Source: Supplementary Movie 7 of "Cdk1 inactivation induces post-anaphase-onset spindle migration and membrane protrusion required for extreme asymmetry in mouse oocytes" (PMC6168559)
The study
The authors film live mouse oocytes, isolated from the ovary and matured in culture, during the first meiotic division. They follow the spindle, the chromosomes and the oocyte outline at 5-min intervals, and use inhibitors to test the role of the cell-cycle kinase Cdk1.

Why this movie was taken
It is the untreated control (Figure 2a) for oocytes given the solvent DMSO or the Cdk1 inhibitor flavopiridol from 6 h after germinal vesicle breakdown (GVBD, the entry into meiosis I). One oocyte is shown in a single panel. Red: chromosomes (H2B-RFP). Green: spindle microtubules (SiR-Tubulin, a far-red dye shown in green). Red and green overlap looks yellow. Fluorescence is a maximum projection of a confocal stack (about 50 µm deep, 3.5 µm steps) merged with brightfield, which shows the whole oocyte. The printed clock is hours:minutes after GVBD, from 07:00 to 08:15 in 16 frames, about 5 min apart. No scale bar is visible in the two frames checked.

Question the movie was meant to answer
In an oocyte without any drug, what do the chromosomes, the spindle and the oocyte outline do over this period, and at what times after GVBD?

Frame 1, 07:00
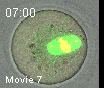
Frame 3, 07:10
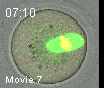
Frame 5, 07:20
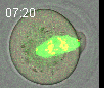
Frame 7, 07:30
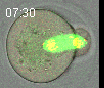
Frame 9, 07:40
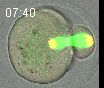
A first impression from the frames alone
A granule-free dome appears within the same 5 min as homologue separation, before the spindle enters it. Seen: the outline has only a slight shoulder at 07:15. By 07:20 a clear dome stands over the outer pole while the flanking cortex has drawn inward and the dome tip has stayed almost in place. The pole lies at the dome's base, and the dome holds no strong tubulin signal. The spindle enters it only after 07:25. Known: spindle advance after anaphase onset has been reported to induce the protrusion in mouse oocytes. Inference: flank contraction around a weaker cap may start the dome, with the spindle enlarging it later. A brief push by the pole between frames is not excluded, because the pole almost touched the cortex at 07:15.

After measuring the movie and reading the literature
Egg bulges before its spindle moves in
In two of four control mouse egg cells, a small bulge was seen ahead of the spindle as chromosomes began to separate, and in the same 5 minutes the spindle and cytoplasm shifted away from it before the spindle moved in.

The cause of this bulge is untested here, and the one drug movie that bears on it goes against flank contraction as its starter.

A mouse oocyte pushes out a small polar body, and this paper argues that the anaphase spindle does the pushing. The first reader saw a bulge before spindle entry. That holds in the untreated oocyte: at 07:15 there is only a shoulder, and at 07:20, when homologues separate, a dome stands over the outer pole with flattened flanks. The pole-to-edge distance goes from 3 to 7.5-8 px and shrinks as the spindle enters. The dome has little tubulin signal but is not strictly granule-free.

The same interval holds a second event. Granules jump 7 px away from the dome, after none in three earlier pairs, and the spindle middle retreats 6 px from the rear membrane before advancing. Movie 3 shows both, and a neighbouring oocyte's edge does not move, so the stage did not shift. Its rear-membrane fit is poor in early frames.

Counts limit the claim. A dome ahead of the pole is seen in 2 of 4 controls (main and Movie 3). In Movie 8 the spindle is already in the dome at first sight; in Movie 6 the pole stays about 3 px under the actin cap. The spindle middle retreats in 3 of 3 control brightfield movies, the leading pole in 2 of 3. With flavopiridol and no chromosome separation (Movie 10), I found neither clear gap nor jump.

Contraction around the pole that drives the contents inward fits best, but is inferred. With a Rho-kinase inhibitor (Movie 28) a dome forms ahead of the pole with almost no jump, so the dome may not need the jump. A weak cap is not supported: cap actin rises. A quick push and recoil between frames remains possible.

The paper plots part of this. Figure 1f and Supplementary Figure 2c start protrusion one frame before spindle migration, and Supplementary Figure 4a shows a brightfield dome at anaphase onset. Figure 2a marks this same dome, with a clock 20 min later than the movie's. The Discussion keeps the spindle push as its model without excluding local signals. I found no retreat reported in what I read; several figures were not opened. If it is general, migration measured from anaphase onset would include recovery from it.

Inward flow with cap protrusions is known in meiosis II. What is left as new is the meiosis I spindle retreat at dome onset, in three oocytes.

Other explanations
1. Brief push by the pole, then recoil (about 25%). For: gap closes 6 to 3 px and a shoulder exists before the dome; Movies 6 and 10 keep the pole at the cap; sustained protrusion needs a spindle and cytochalasin D blocks it. Against: retreat already present in the first dome frame of the main movie and Movie 3. Not excluded at 5-min sampling.
2. Outward actin growth or local change of the cap (about 20%). For: cap thickening, Movie 28 dome without jump, transient domes in 3/16 nocodazole oocytes. Against: 30/35 CK666 oocytes still protrude; 0/21 nocodazole plus flavopiridol oocytes protrude.
3. Tilt, projection or stage shift (about 10%). For: outline crosses the dome base; main-movie zona match is weak; Movie 8's background match is ambiguous (-4 px). Against: fixed neighbour in Movie 3; distances from the cell's own rear membrane.
4. Continuous spindle push from the start (low for the first dome frame in 2 of 4 controls; Movies 6 and 8 are compatible with it). Well supported for enlargement.

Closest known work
Nearest: PMC8448345 (Dehapiot 2021, opened by keyword), meiosis II: at anaphase, protrusions form over each chromatid cluster and cytoplasm flows away from the polarised domain, coinciding with furrow ingression. Left as new: meiosis I, a spindle end-on to the cortex, and retreat of the spindle itself at dome onset.
PMC6168559 (source, opened): same oocyte and dome timing; spindle-force model; no retreat reported.
PMC3179692 (Wang 2011, opened by keyword), meiosis II: cap protrusion and invagination as separate forces.
PMC3690527 (Dehapiot 2013, opened by keyword): Cdc42 cap seems dispensable for first polar body protrusion.
PMC7341875 (opened by keyword): spindle speed up about 8-fold right after anaphase onset; no retreat found in passages read.
PMC10569601 (abstract only): contractile cortex in C. elegans polar body extrusion.

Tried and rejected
'Granule-free': rejected. Tip staying in place as proof of flank contraction: rejected, because granules and spindle move 7-8 px with it. Movie 8 as an empty dome: rejected; chromosomes and pole are already there. Movie 8 granule jump in the lab frame: background match ambiguous, so only the rear-membrane distance is used. Movie 6 rear-membrane distances: middle falls 55.0 to 49.5 at onset but later values swing as the spindle rotates, so not counted. Movie 10: measured, no clear gap or jump. Outline fit from frame 7: unreliable. Weak cap: not supported.

